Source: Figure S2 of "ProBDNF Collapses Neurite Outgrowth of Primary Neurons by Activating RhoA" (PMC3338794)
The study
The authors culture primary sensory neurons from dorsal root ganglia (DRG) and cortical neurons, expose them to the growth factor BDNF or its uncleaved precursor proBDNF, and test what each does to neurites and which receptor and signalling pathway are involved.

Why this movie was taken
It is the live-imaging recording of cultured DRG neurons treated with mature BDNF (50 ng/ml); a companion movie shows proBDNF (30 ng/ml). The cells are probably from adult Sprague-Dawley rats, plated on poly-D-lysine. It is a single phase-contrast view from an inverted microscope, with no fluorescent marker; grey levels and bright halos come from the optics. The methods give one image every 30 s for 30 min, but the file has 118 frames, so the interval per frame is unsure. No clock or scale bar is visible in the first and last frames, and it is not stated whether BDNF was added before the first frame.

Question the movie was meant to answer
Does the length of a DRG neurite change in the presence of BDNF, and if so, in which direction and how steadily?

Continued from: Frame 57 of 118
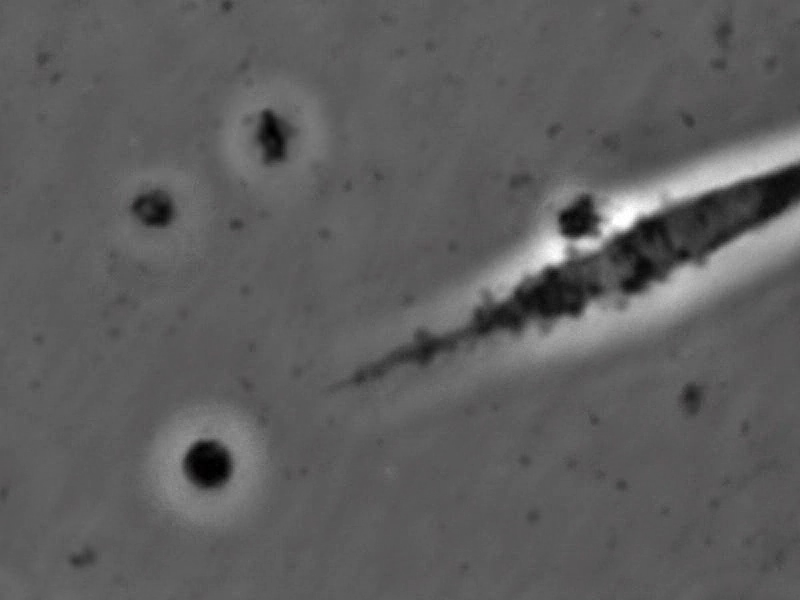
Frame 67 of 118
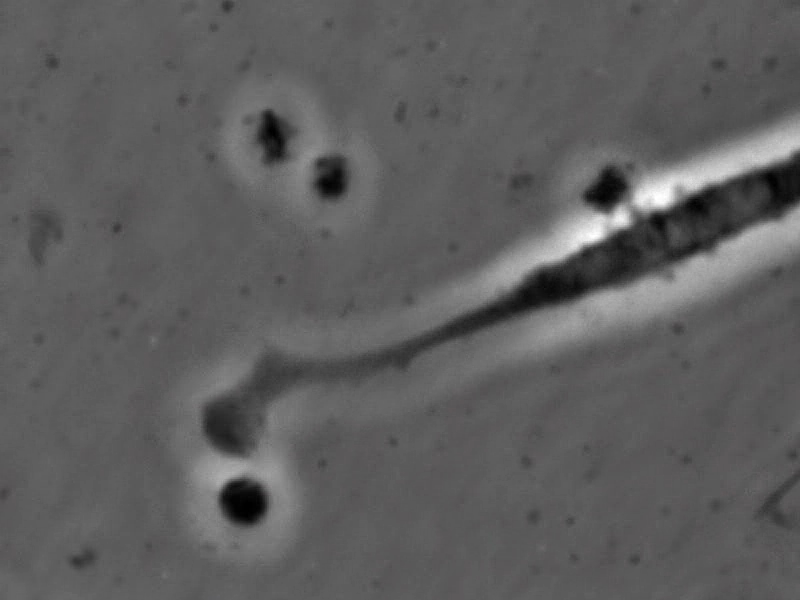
The process switches from withdrawal to real outgrowth, rebuilding a spread growth cone and passing the front it had held through the recent notes. A swelling first gathers near the knobbed tip, which folds into a hooked end with little gain. The end then flattens into a pale fan, turns toward the round body ahead, and sends out a fine extension that fills into a broad, rounded lobe beside it. Actin probably drives the spreading, with new grip on the polylysine letting cytoplasm follow. Contact is not clear, and the body shifts away slightly.

The cell body keeps backing off until about frame 62, then reverses and starts to follow the tip, as would be expected if the newly gripping growth cone now pulls on it. Behind the tip, the beaded strand becomes a smooth, thicker shaft as blebs disappear from the forward part; fewer remain along the spindle. Lower actomyosin pressure or firmer membrane–cortex attachment would explain both changes. This recovery makes my suggestion of early degeneration unlikely.

Length clearly increases, after a long delay and in a burst. BDNF–TrkB signalling that eases contraction would fit, but so would a spontaneous growth cycle.

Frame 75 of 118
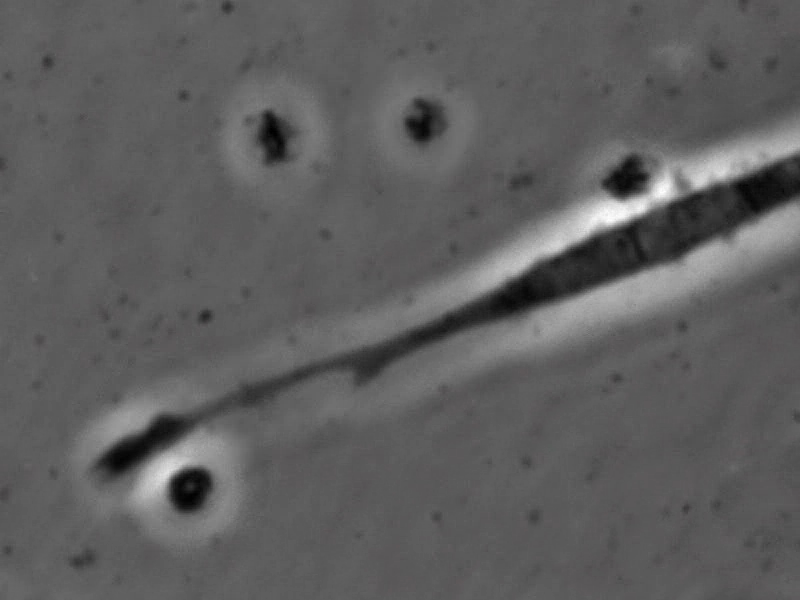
The process keeps elongating, in a cycle of contracting, reaching and filling. Its broad lobe first rounds into a dense ball, with a pale gap before the shaft, then rejoins it and sends a fine extension past the round body. That extension widens into a small fork, condenses into a wedge, puts out a thin veil and ends as a dense, elongated tip well beyond its earlier front. The rejoining supports a stretched neck hidden by the halo. Actin probably drives each reach, while actomyosin gathers cytoplasm into the tip once it grips.

The shaft loses its bend and becomes straighter and thinner, so the tip is probably pulling on it. The cell body follows, its dark transverse band moving tipward by about half the spindle's width before settling near frame 72. Part of the tip's early advance is therefore the whole cell moving, and some may be stretch, but the tip goes much farther than the body. A small side spur on the shaft could be a persisting adhesion or a new protrusion.

The spindle is smoother, with fewer blebs, consistent with lower cortical pressure. Outgrowth now outlasts a single burst, which fits BDNF support better than before, but without an untreated comparison it remains unproven.

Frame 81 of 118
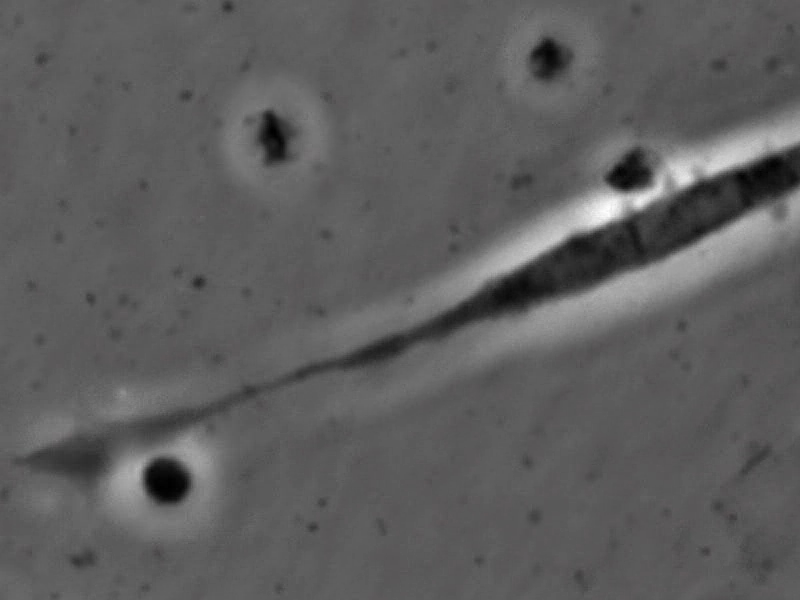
The process tests a new direction, abandons it and then drives its growth cone farther forward, lengthening again. The dense tip first sharpens and sends a long, thin, curved extension sideways around the round body, but this is gone one frame later. A filopodium-like process that failed to grip would fit, although a drifting strand caught briefly at the tip could look similar. The tip then gathers into a bulb, turns away from that side, opens into a flat fan and narrows into a pale spearhead well past the old front. Its paleness suggests that cytoplasm has spread thin on the polylysine, probably behind actin-driven protrusion.

The shaft's side spur shrinks into a smooth swelling as the shaft straightens and thins, which favours my earlier idea of an adhesion letting go under tension. The spindle's dark band barely moves, so the process is lengthening without the whole cell shifting, though partly perhaps by stretch. Growth is sustained but uneven; BDNF's role remains unproven.

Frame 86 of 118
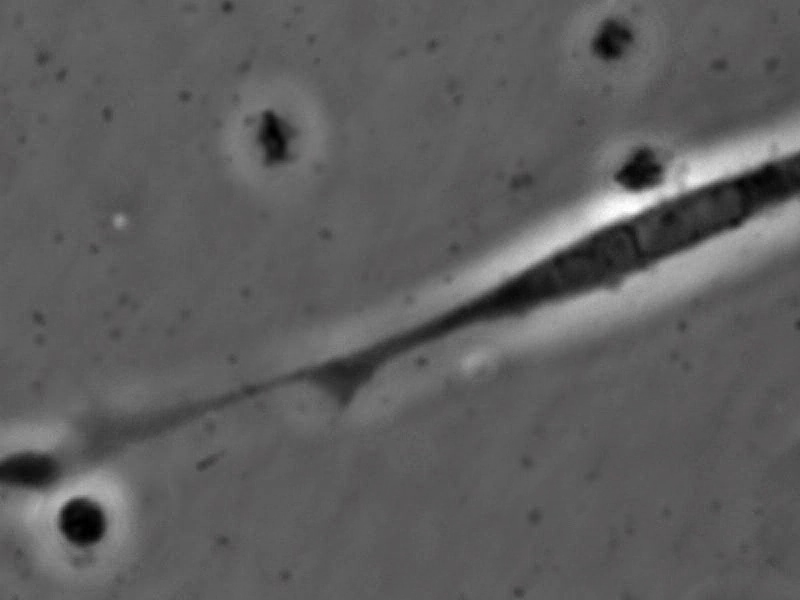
The process drives its growth cone forward again by splitting, spreading sideways and regathering, while a second site of outgrowth opens on the shaft. The spearhead first divides into two points. These merge into a pale fan lying across the direction of growth, which condenses into a dense, haloed body at the edge of view. Actin spreading on two fronts, then actomyosin gathering cytoplasm once grip is gained, would explain the sequence. A pale gap behind the fan closes and then partly reopens, consistent with the earlier thin neck, though separation cannot be excluded. The round body shifts the same way, perhaps nudged along.

Late in the interval, a triangular protrusion appears and grows near the shaft's former side swelling, probably a lamellipodium that could become a collateral branch. This weakens my reading of that site as merely a releasing adhesion. The spindle stays put and the nearby shaft thickens, so stretch alone is unlikely. Elongation continues, but the tip reaching the edge means length can now only be underestimated.

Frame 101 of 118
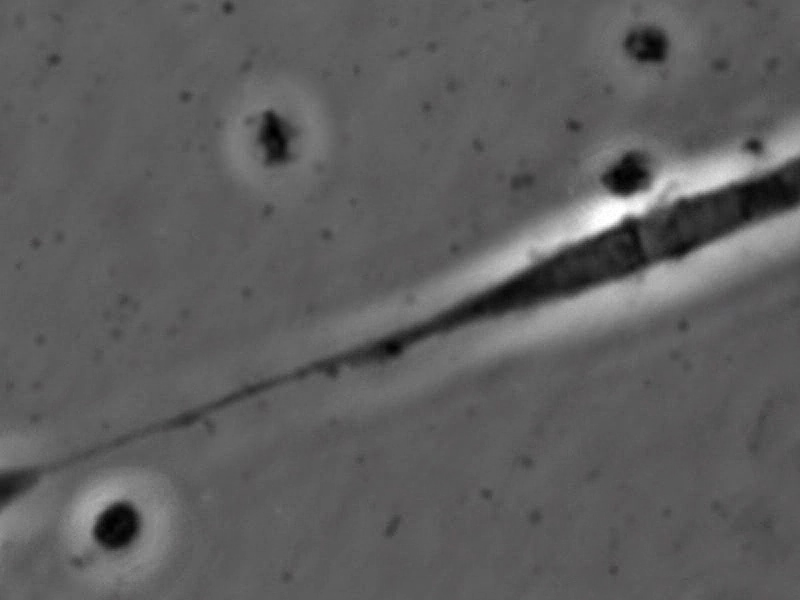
The process keeps its forward gain and turns the wake of its growth cone into a slender shaft. The dense tip and the pale region behind it join into a forked fan, part once more, then rejoin and narrow to a taper. These repeated reunions strengthen the thin-neck reading. The broad region then leaves a nearly straight thread ending in a dense wedge at the edge of view. In growth cones elsewhere, actin withdraws from the rear as microtubules bundle there; that probably happens here, with tip traction adding stretch. Further advance is likely but unmeasurable.

The triangular side protrusion shrinks to a ragged ridge, then flattens, so it was a transient lamellipodium rather than a collateral branch. Small knobs, including a dark one, appear on the thinned shaft last: perhaps early beading under tension, cargo or stuck debris. The spindle stays put, its transverse band fixed. The round body merely jitters, weakening my idea that the tip nudged it. BDNF's contribution remains unproven.

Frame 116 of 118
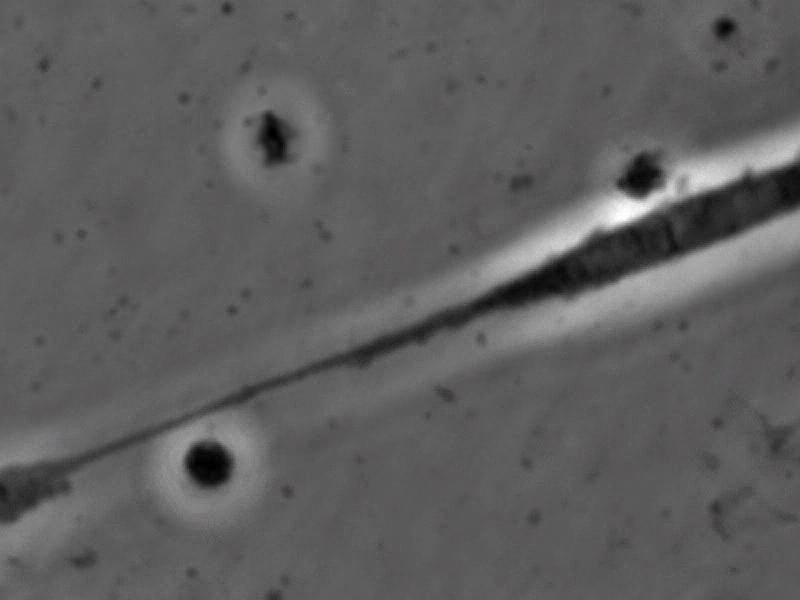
The process holds its gained ground and strengthens the link to its growth cone, with no visible retraction. The faint thread behind the tip thickens into a continuous shaft, with swellings that form there and soon smooth out, probably as cytoplasm refills it. The dense wedge stays at the edge of view, then in the last step broadens into a paler, granular region with a ragged rear margin. This is probably a lamella spreading on the polylysine, though slight rearward slipping could look similar because its front is hidden.

Farther back, the shaft's dark knob breaks into a fringe of small protrusions that largely smooths, making stuck debris or lasting degeneration less likely. The spindle's transverse band, steady until now, drifts away from the tip by more than half the spindle's width, and the rear limit of the pale middle moves with it as the spindle's front tapers. Their joint movement favours the whole cell body backing off over surface flow, and would add stretch to the shaft. The round body moves independently toward the shaft.

Late elongation is thus retained, but further growth and BDNF's role remain undetermined.

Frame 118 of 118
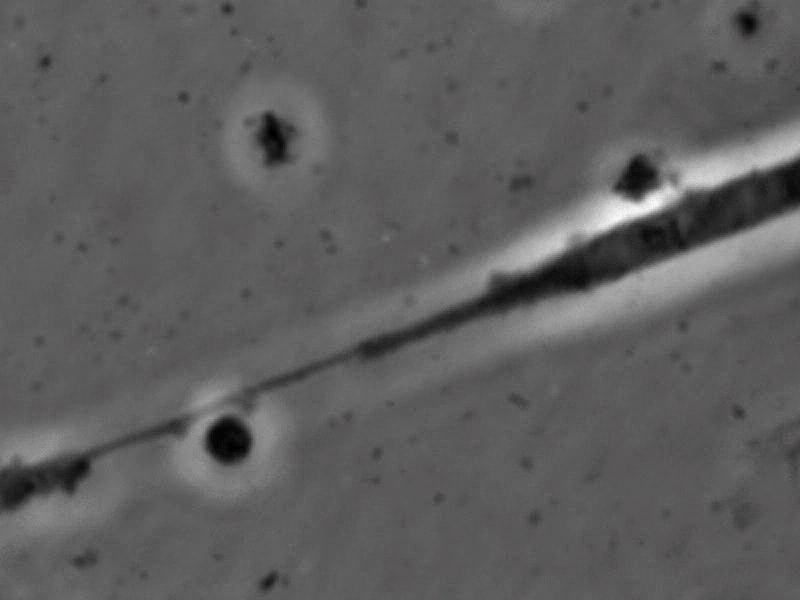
The process ends the recording still extended, but its growth cone is contracting behind a hidden front rather than visibly spreading. The pale, granular region at the edge of view narrows, darkens and breaks into rounded knobs, and its rear margin moves slightly toward the spindle. This weakens my reading of a lamella spreading: actomyosin is probably gathering the membrane into thicker lobes, perhaps with a small rearward slip.

The shaft stays taut and roughens. A small swelling appears on the side facing the round body, then a second beyond it as that body reaches the shaft. These could be blebs, short protrusions or tension beads; the shaft's faintness there is probably the body's halo rather than a break. New bumps on the spindle's tapering front suggest renewed cortical pressure.

Overall, the process stalled and partly withdrew, then elongated well beyond its starting length in uneven bursts. That is compatible with BDNF support, but one process without an untreated comparison cannot show that BDNF caused it.

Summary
A neurite or similar cell process lengthens when actin-driven protrusion gains grip and microtubules and cytoplasm fill in behind; it shortens when actomyosin contraction wins. These mechanisms are known from other work; this movie shows only shape and position. Times are frame numbers, because the interval is unsure.

The process began with a compact tip (frames 1–6), then spread, forked and turned toward a neighbouring cell (7–15). Its neck thinned until the tip looked almost separate (17), then reconnected (by 23). From about 24 to 41 the tip broke into knobs, probably blebs, and made no net gain. The thick part then withdrew (42–57), abruptly near frame 52, leaving a thin strand anchored at the old front. The cell body moved too: it slid tipward until about 36, backed off by about two spindle widths by 62, followed the tip again until about 72, held still to about 102, and then backed off once more. A spread growth cone re-formed by about 67, blebs declined, and the tip advanced in bursts past the round body (75), reaching the edge of view by 86. The gain was kept to frame 118, when the tip looked knobbed again and may have slipped slightly rearward.

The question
Partly answered. This process lengthened, but not steadily. Its outermost reach was nearly the same in frames 1, 41 and 57. Its thick part retreated through about 57, partly because the whole cell body moved back. Nearly all lasting elongation came between about 58 and 86, when the tip gained at least seven spindle widths. The body moved little after 72, so the later gain is not whole-cell movement. The final length is a minimum, and stretch may contribute.

The movie does not show that mature BDNF caused the growth. It follows one process, and the time of addition is unstated. In the companion proBDNF recording the thick process instead withdraws toward the edge of view, but that is also one process, and no untreated recording is included. The cell's identity is also unconfirmed.

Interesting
First, heavy blebbing accompanied the stall and withdrawal (27–57), and the spindle's outline was about three times smoother during later outgrowth (76–86). Outgrowth began while spindle blebs were still present, and smoothing appeared near the tip first. Falling actomyosin pressure or firmer grip could drive both, since other cells switch between blebs and lamellipodia with contractility and adhesion (PMC3989058). I am fairly sure of the association, less so of the cause. Test with a myosin or RhoA activity reporter, ROCK or myosin inhibitors, and a stickier substrate.

Second, the tip repeatedly seemed almost detached, then rejoined (17–23, 68–69, later 81–101). A very thin neck could let the growth cone hold its grip while cytoplasm withdraws and returns. I am fairly sure of reconnection, but the halo may hide the link. Test with a membrane dye, a microtubule marker and photobleaching across the neck.

Third, the spindle may be a bipolar cell body, possibly a Schwann cell: it has a nucleus-like outline (27, 50) and shifts back and forth as a unit. If so, the response may be glial and involve p75NTR or truncated TrkB. I am moderately sure that it is a cell body, less so that it is glial. Test by staining the same cell afterwards for βIII-tubulin, S100, TrkB, p75NTR and DNA.

